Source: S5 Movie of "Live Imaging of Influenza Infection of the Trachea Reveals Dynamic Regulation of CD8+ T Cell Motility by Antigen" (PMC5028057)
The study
The authors set up the mouse trachea as a site for live imaging of influenza infection, and measure how virus-specific CD8+ T cells move in the infected airway on different days after infection.

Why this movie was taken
It is the day 9 example in a series filmed on several days between days 5 and 14. C57BL/6 mice received GFP-expressing OT-I CD8+ T cells (green), which recognise an ovalbumin peptide, and were then infected intranasally with X31-OVA-I influenza virus carrying that peptide. The trachea of an anaesthetised, ventilated, warmed mouse was exposed and filmed by multiphoton microscopy between the cartilage rings. White is not explained in this caption; in the companion movies it is second harmonic signal from the outer collagen sheath. Single panel: an extended-focus view in a 3D box, apparently from inside the trachea looking out (the caption wording is incomplete). Scale bar 100 µm. The printed clock runs from 0 to about 1 h 2 min, with about 57 distinct frames. A colour bar is labelled Time.

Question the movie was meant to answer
How do the CD8+ T cells move in the infected trachea on day 9?

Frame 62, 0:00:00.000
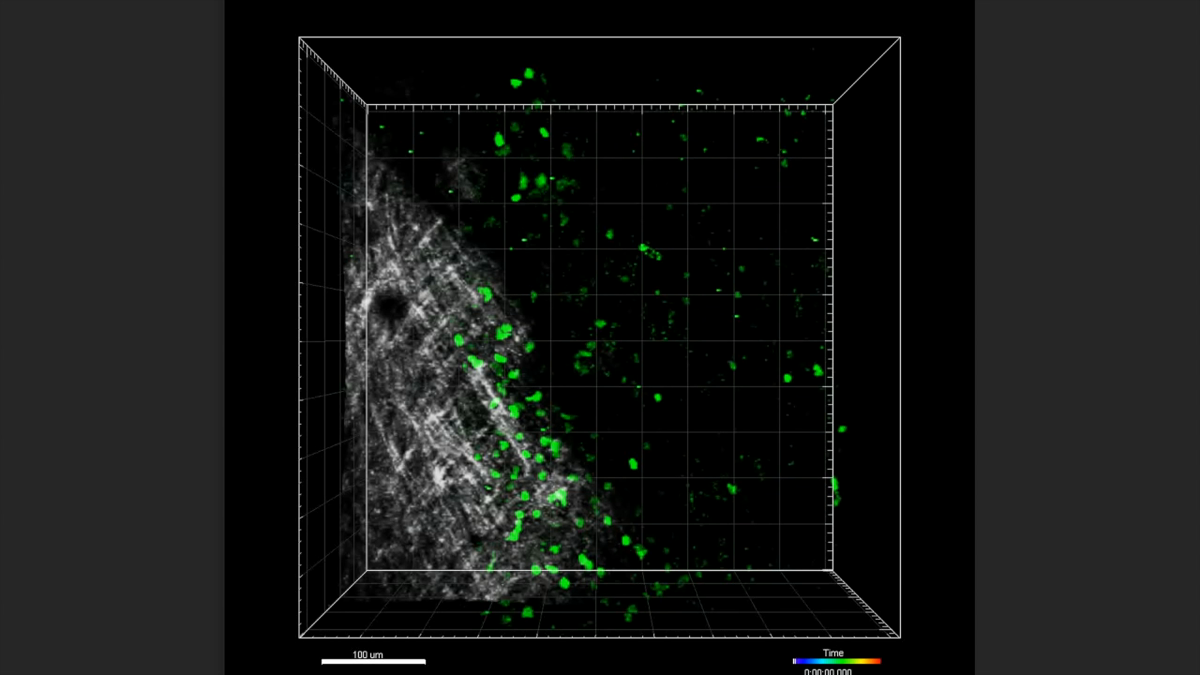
The mouse trachea is a thin, layered tube: an airway epithelium that influenza infects, a lamina propria with vessels beneath it, and an outer collagen sheath between the cartilage rings. Infected cells display viral peptides on MHC class I, here including the ovalbumin peptide seen by OT-I cells. From other work, such T cells are primed in draining lymph nodes, multiply, enter the airway through blood vessels, and then search for infected cells to kill. Contact with antigen often slows or stops them, so their movement can hint at whether they are searching or engaged. In this infection model, virus is cleared between days 8 and 9 (PMC7444504), and the film asks how the cells behave at that stage.

Many OT-I cells are already in the tracheal wall. They crowd in a band that overlies the edge of the fibrous collagen, with others scattered beyond it, probably in the mucosa as the curved wall passes through the imaged volume. The view is flattened: in the rotating companion view of this tissue, most cells form a layer on the airway side of the sheath, apparently tens of micrometres from its brightest bundles, so overlap with a fibre here need not be contact. Most cells are compact, roughly 10 µm across, and some are elongated or irregular, suggesting crawling. The dimmest specks may be deeper cells or debris. A round gap in the collagen may be where a vessel passes. GFP marks cell identity, not antigen recognition, and one frame cannot show speed.

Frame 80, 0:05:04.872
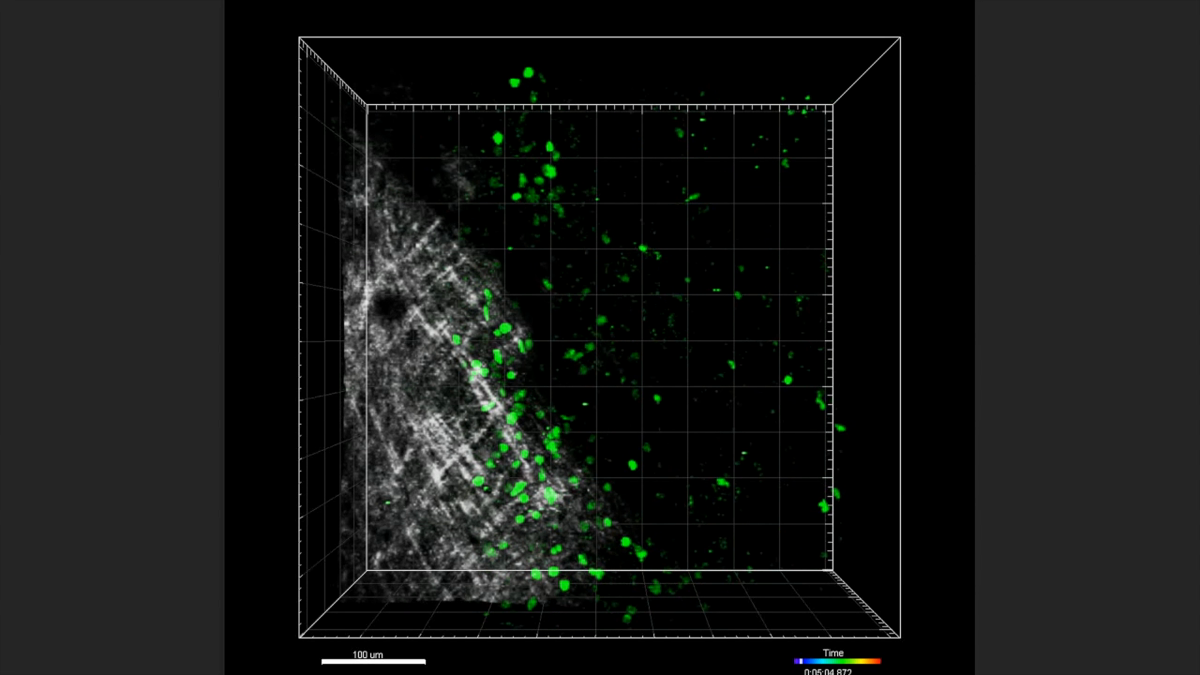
The OT-I cells are behaving as a mixed population, with some crawling through the airway wall and others holding their ground. The collagen and its round gap stay in place, so the displacements are not tissue drift. At the edge of the volume farthest from the collagen, one cell stretches out and advances steadily by roughly 25–30 µm in five minutes, about 5–6 µm/min, which fits amoeboid crawling driven by actin at the front and myosin contraction at the rear. Near the upper collagen margin, another draws out into a narrow shape while barely travelling, probably squeezing along the matrix or probing it.

Several rounder cells, including a few just beyond the collagen, hardly move. They could be held by antigen, retained by adhesion molecules or simply pausing; without a marker for infected cells or for signalling, arrest does not prove recognition. In the crowded band, identities are harder to follow, and motion in depth would be underestimated.

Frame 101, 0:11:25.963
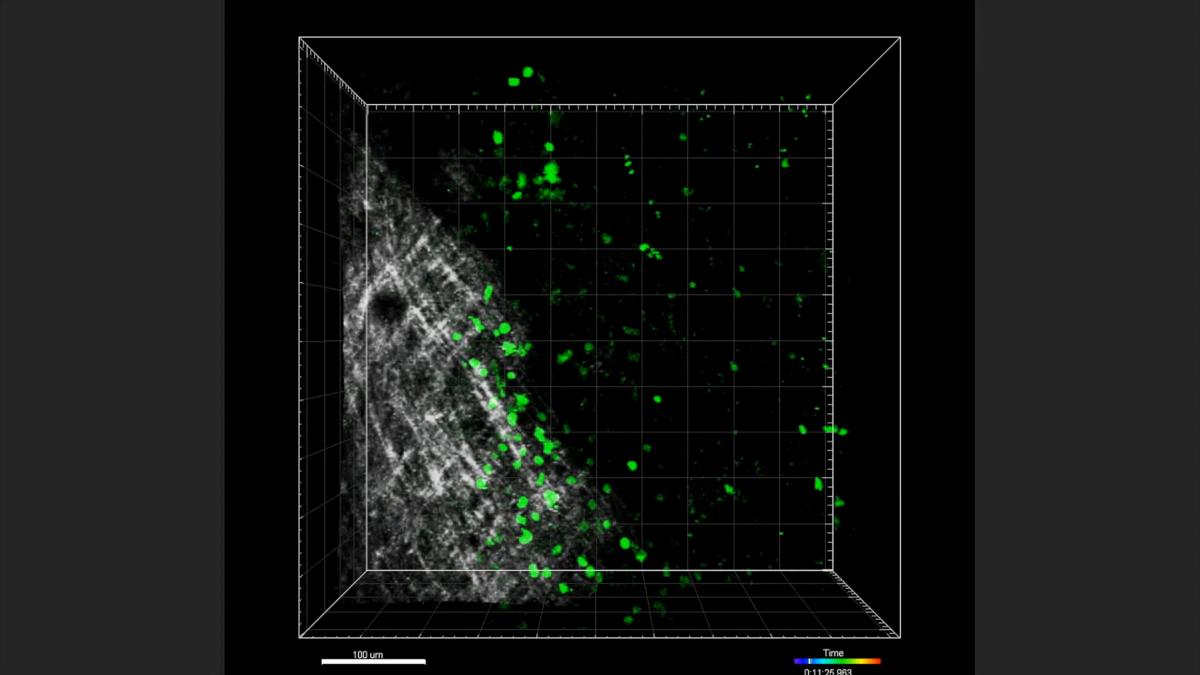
The OT-I cells remain a mixture of settled and moving cells, and most of the moving ones travel only short distances, often stopping or brushing past one another. Several cells just beyond the collagen barely shift over more than six minutes, so their arrest outlasts a brief pause. In the lower part of the crowded band, a few crawling cells converge into a compact knot and then separate within minutes. That fits chance contact in tight matrix, or a shared attraction such as chemokine or an antigen-bearing cell, but nothing here distinguishes these.

At the edge farthest from the collagen, one irregular cell lingers, then advances roughly 20 µm, mostly in the last few minutes, suggesting stop-and-go crawling. A nearby rounded cell accelerates: it creeps for about two and a half minutes, shifts about 13 µm in the next step, and then lies about 30 µm farther along the same heading 76 seconds later, before stopping. The steady heading favours one cell making a burst of about 24 µm/min, fast but possible for a T cell, although a swap with a cell from another depth is not excluded. Near the upper collagen margin, a thin cell shortens and a thin body reappears there later, consistent with repeated stretching in a narrow space.

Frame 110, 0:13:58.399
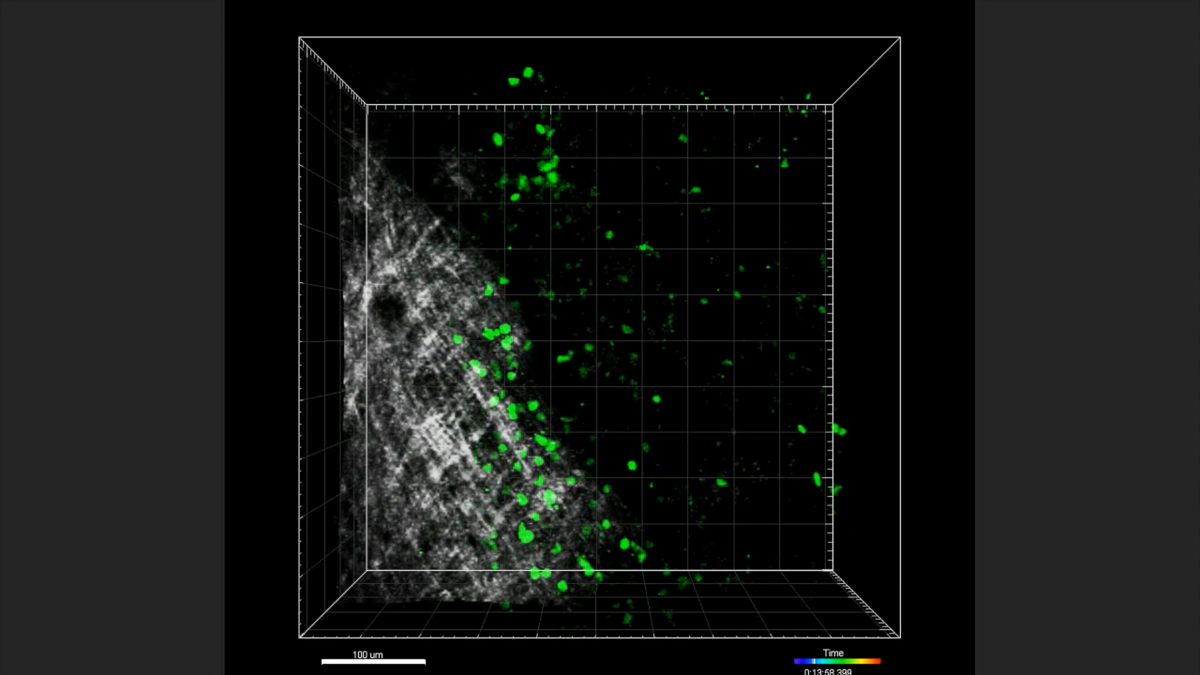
The OT-I cells keep crawling in short bursts, drawing together in places and separating in others. Near the upper collagen margin, one irregular cell advances about 15 µm, roughly 6 µm/min, and stops beside a rounded cell that has not moved. Lower in the band, two neighbours close into a compact knot. Beyond the upper edge of the collagen, a dense clump instead loosens into distinct cells. Such short-lived contacts fit T cells sharing the same narrow spaces, and may include brief scanning of the same antigen-bearing cell, which is unlabelled here. Several cells in the probable mucosa still hold position, extending their arrest.

The collagen pattern also changes within about 76 seconds: a striped bundle becomes prominent while others, and the vessel-like gap, grow less distinct. That is too fast for matrix remodelling. The sheath and the settled cells do not shift sideways with it, so a slight movement in depth is the likelier cause. Cell displacements across the tissue therefore still mean crawling, but dim cells that vanish may simply have left the imaged depth.

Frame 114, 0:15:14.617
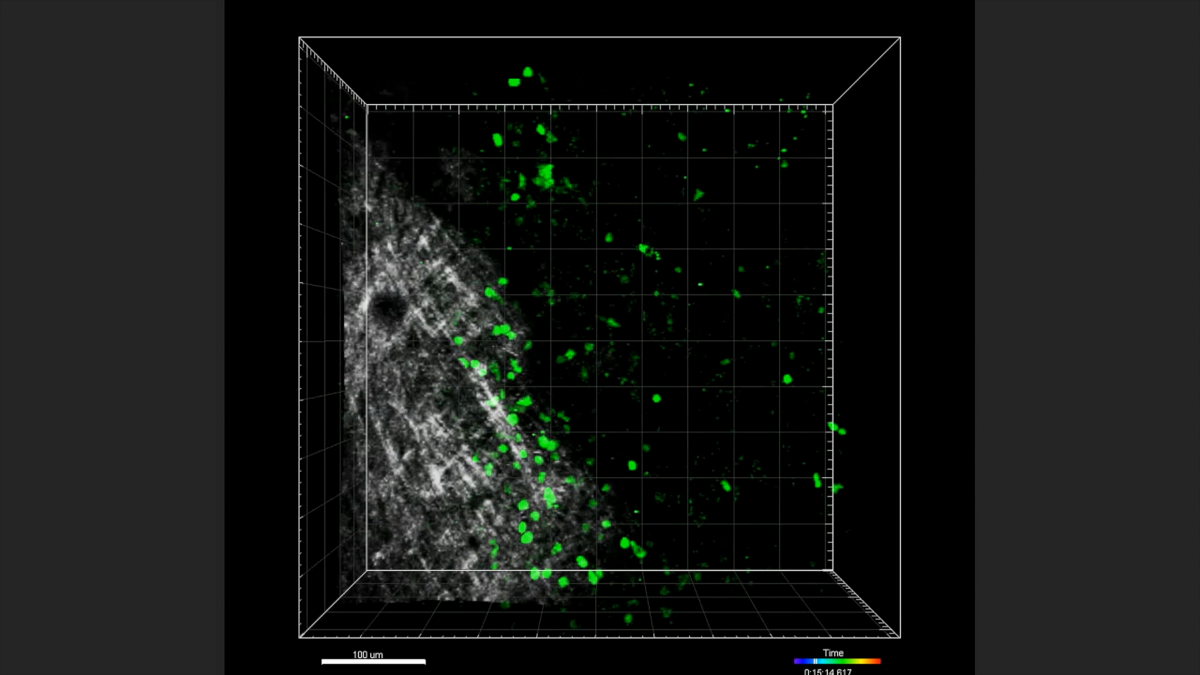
The OT-I cells keep making and breaking contacts on a scale of about a minute, with little net travel. Low in the crowded band, the compact knot opens back into two touching but distinct cells, and an elongated body nearby gives way to two separate ones. Beyond the upper collagen edge the loosened clump tightens again. Such rapid reversals fit cells jostling in shared spaces better than stable, synapse-like arrest, although overlap in depth could mimic either. One dim cell in the probable mucosa is now elongated and may have moved about 15 µm, consistent with crawling, while several rounder cells there still hold position.

Far from the collagen, one cell disappears and a bright one appears about 50 µm away, at the spot where a rounded cell had rested during the first minutes. One cell returning would need nearly 40 µm/min, at or beyond the upper limit of crawling, so entry from another depth or transport by fluid is also possible. In these frames the two spots are not filled at the same time, which leaves a single cell possible. The vessel-like gap sharpens again as the striped bundle fades, supporting tissue movement in depth over matrix remodelling.

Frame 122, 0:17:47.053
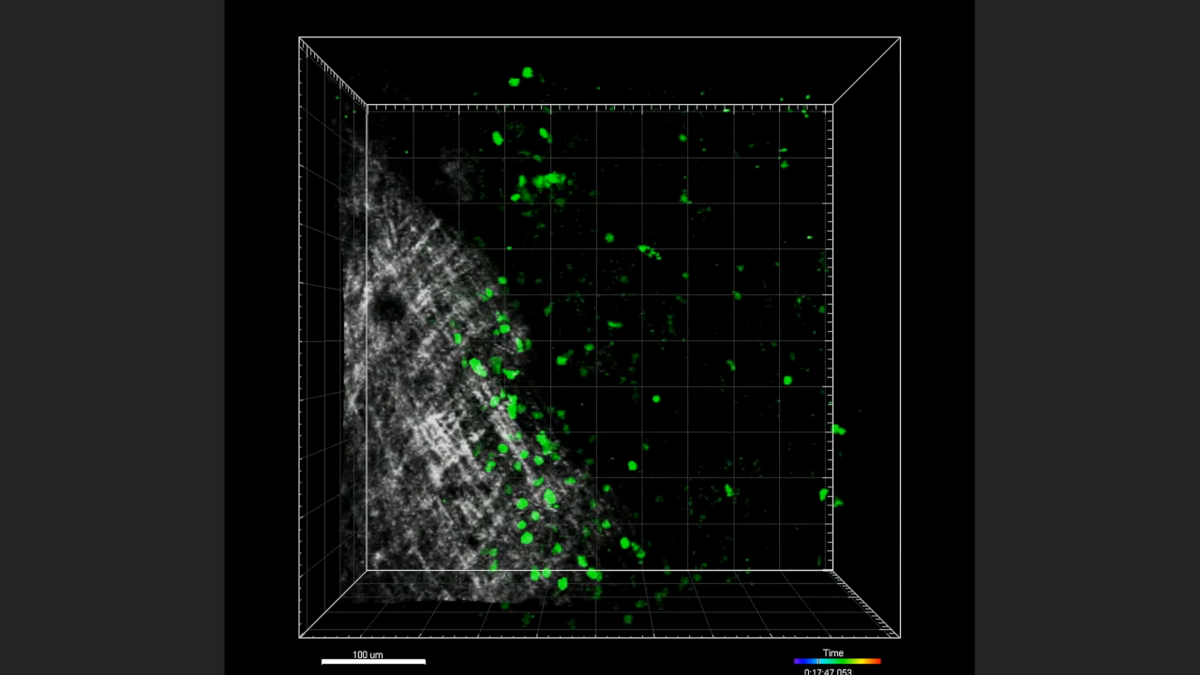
Most OT-I cells are still confined to small territories, while a minority crawl slowly through the probable mucosa. One irregular cell there advances about 10 µm in 2.5 minutes, roughly 4 µm/min. Near the edge farthest from the collagen, an elongated cell shifts about 10–15 µm, mostly in the first half of the interval, which fits stop-and-go crawling. Several rounded neighbours and some large cells low in the crowded band keep their places, arguing against a wholesale sideways shift of the tissue.

In the band, two cells beside the striped bundle come together within about a minute and remain touching. Beyond the upper collagen edge, the clump spreads sideways without dispersing, so rapid rearrangement of its members goes with a gathering that lasts. Shared antigen or chemokine could hold cells there, but so could confinement. A beaded GFP-bearing body in the mucosa stays fixed; it may be a fragmenting cell, though no death marker tests this.

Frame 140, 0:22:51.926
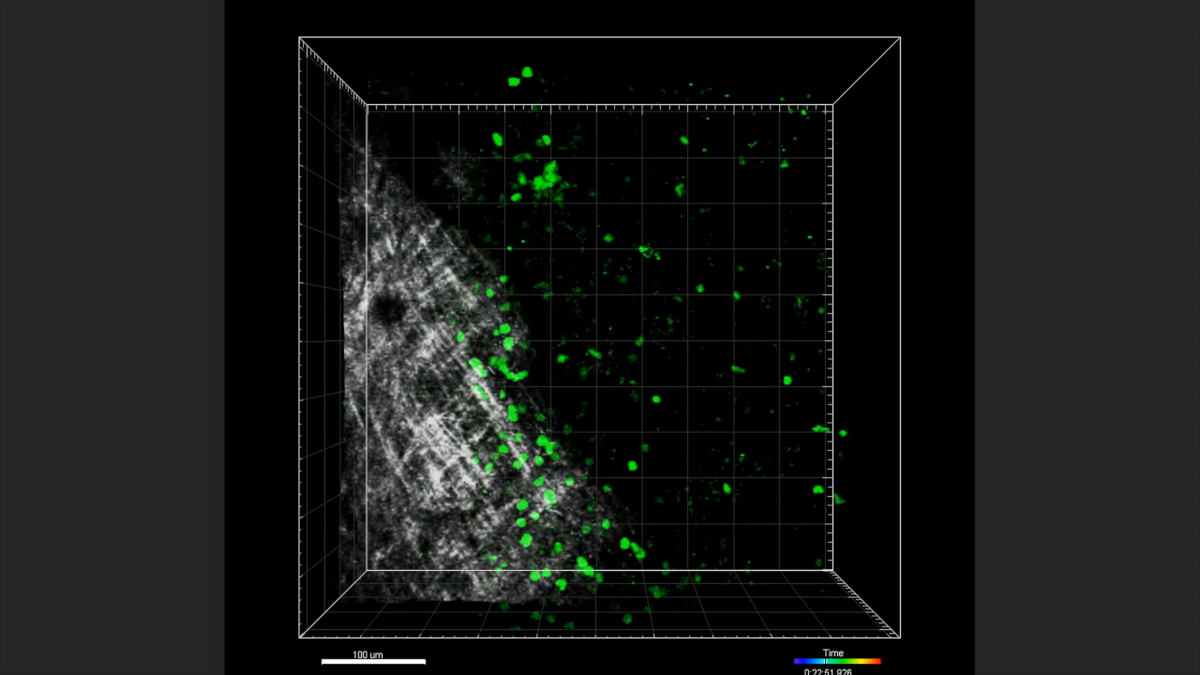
The OT-I cells still show local engagement without wholesale arrest: the gathering beyond the upper collagen edge loosens into separate cells over about 2.5 minutes, then packs into a compact clump again by the end. It has kept its place throughout, so individual cells shuffle while something, perhaps antigen, chemokine or confinement, keeps them nearby.

In the crowded band, the pair that came together beside the striped bundle separates within about a minute. A neighbouring cell that overlies the bundle lengthens and creeps about 15 µm toward the bundle's upper end, roughly 3 µm/min. Its path runs parallel to the fibres, but in a flattened view it may lie well inside the sheath, so guidance by these fibres cannot be inferred. At the edge farthest from the collagen, an elongated body resolves into two cells, one advancing about 15 µm mostly in the second half.

Several rounded cells in the probable mucosa have still not moved. The beaded body also persists, consistent with an immobile or dying cell. Collagen again varies with depth, so newly bright mucosal cells need not have crawled in.

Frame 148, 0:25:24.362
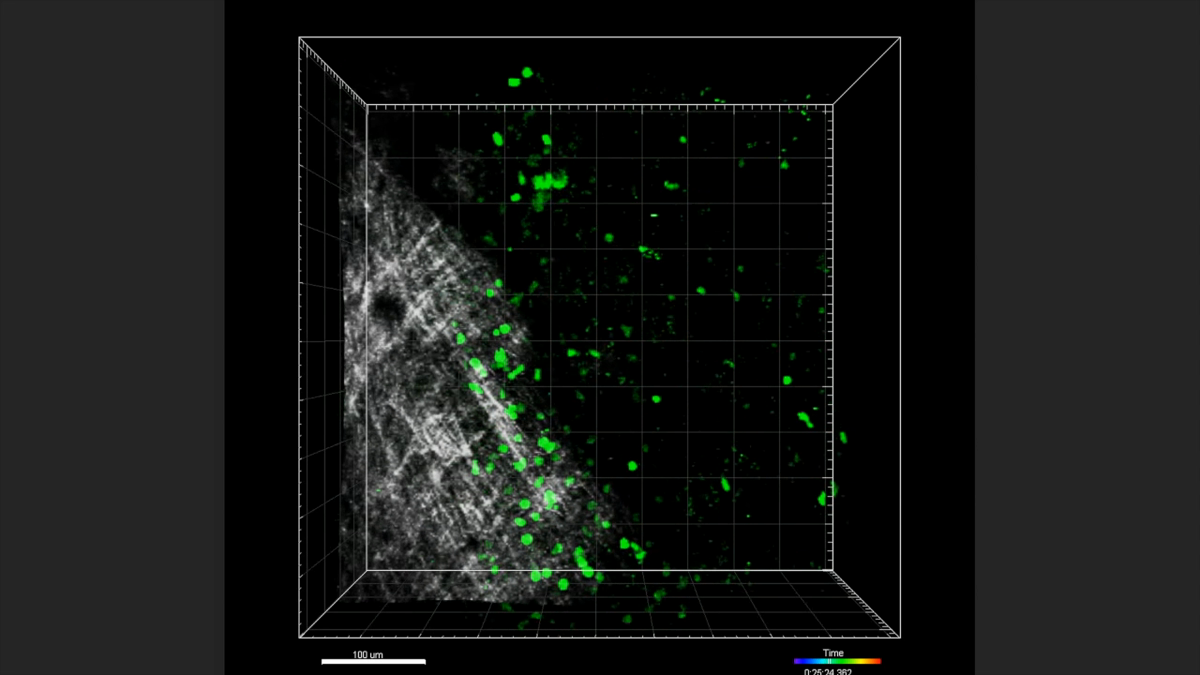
The OT-I cells are still crawling in bursts within small territories. In the upper crowded band, one cell stretches, then rounds up about 15 µm away, roughly 6 µm/min. Beside it, a chain of touching cells opens up, and one member seems to move a similar distance away from the collagen. This fits actin-driven crawling through shared gaps, with contacts too brief to look like stable target engagement.

At the edge farthest from the collagen, a bent, elongated cell moves about 18 µm inward at a nearly even pace, about 6–8 µm/min in both halves, and lengthens as it goes. Two cells just below it meet within about a minute and part again. In this model adding back the ovalbumin peptide on day 9 restores arrest (PMC7444504), suggesting antigen is then limiting, and such short encounters would be expected; antigen is not labelled here.

The gathering beyond the upper collagen rearranges into a short row without dispersing, and several rounded cells and the beaded body remain fixed, so local retention persists alongside crawling.

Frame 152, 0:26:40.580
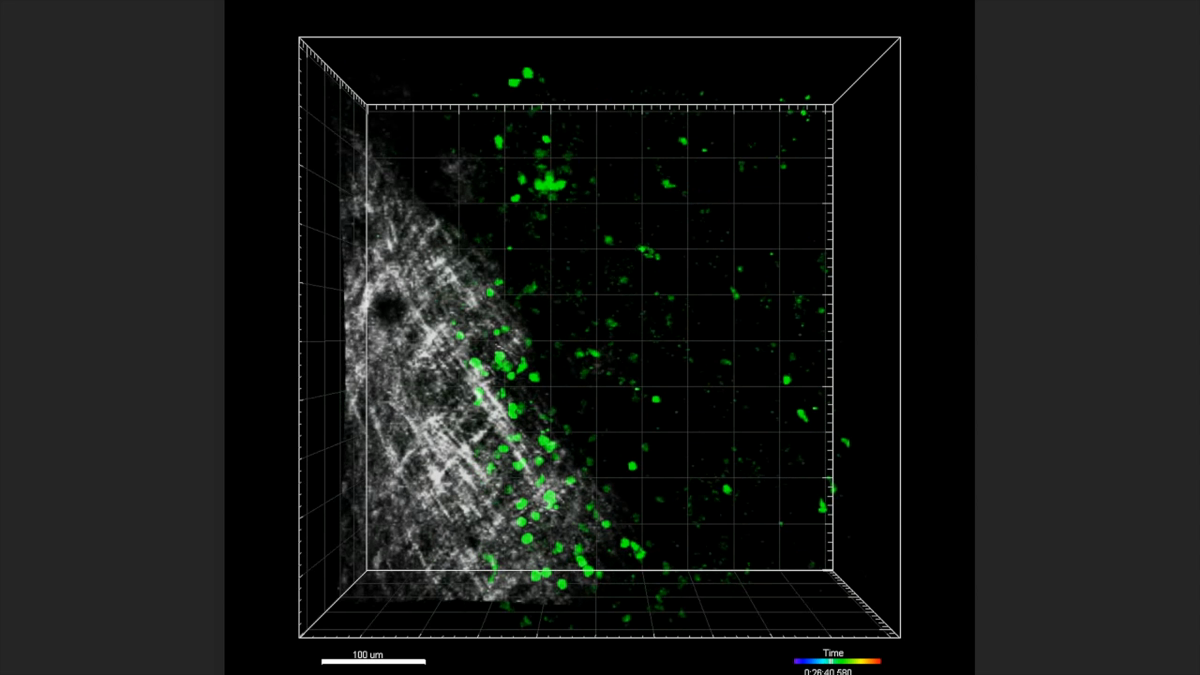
The OT-I cells carry on at much the same pace in this 76-second step, with single cells slowing while others move: typical step speed stays near 1 µm/min, and elongated cells are as common as before. At the edge farthest from the collagen, the bent cell that had been moving inward shortens by about a quarter and slows, gaining only about 5 µm. An elongated cell in the probable mucosa also shortens and dims, moving only about 4 µm. In the upper crowded band, the stretched cell beside the recently opened chain stays irregular. Shortening fits partial loss of front-rear polarity, which could follow a brief antigen contact or simply be part of intermittent crawling.

Low in the band, a curved body about 20 µm long appears where only dim GFP patches lay before. It may be a cell stretching through the matrix, but different collagen bundles sharpen at the same time, so a depth shift could have revealed it, and could equally explain a mucosal cell that vanishes. The gathering beyond the upper collagen flattens but holds together, and the beaded body stays put.

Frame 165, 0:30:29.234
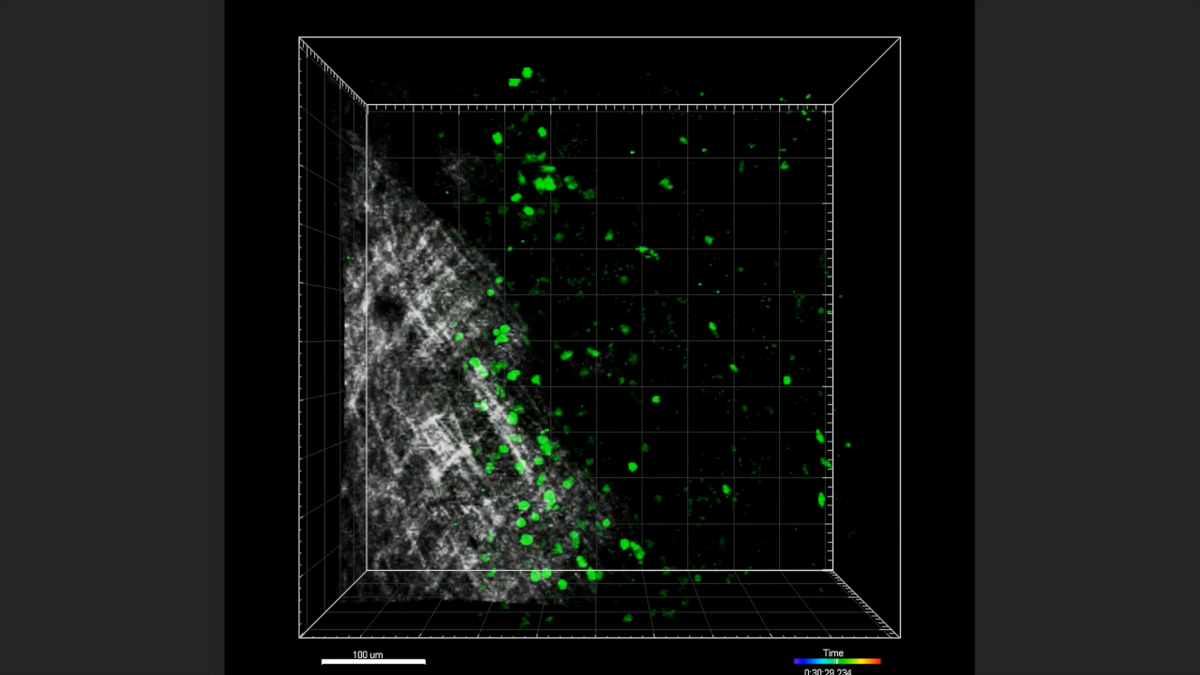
The OT-I cells continue crawling within small territories, and one now clearly turns back on its own path. At the edge farthest from the collagen, the cell that had moved inward and slowed lengthens again and heads back toward the edge, covering about 25 µm in 3.8 minutes, fastest in the middle of the interval at roughly 10 µm/min. That fits re-formed front-rear polarity in the opposite direction, a local back-and-forth search rather than directed transit.

In the upper crowded band, a large cell shifts about 18 µm along the collagen margin and joins two neighbours in a knot. In the probable mucosa, a neighbouring pair breaks apart as one member creeps about 15 µm toward the collagen, then stops. Brief contact followed by departure fits scanning better than stable engagement, though targets are unlabelled.

The gathering beyond the upper collagen loosens around a compact core. A bright cell appears just below it with no visible approach, probably from another depth, and then lingers. Several rounded cells and the beaded body stay fixed. The curved body low in the band did not persist, which favours a depth shift over a stretching cell.

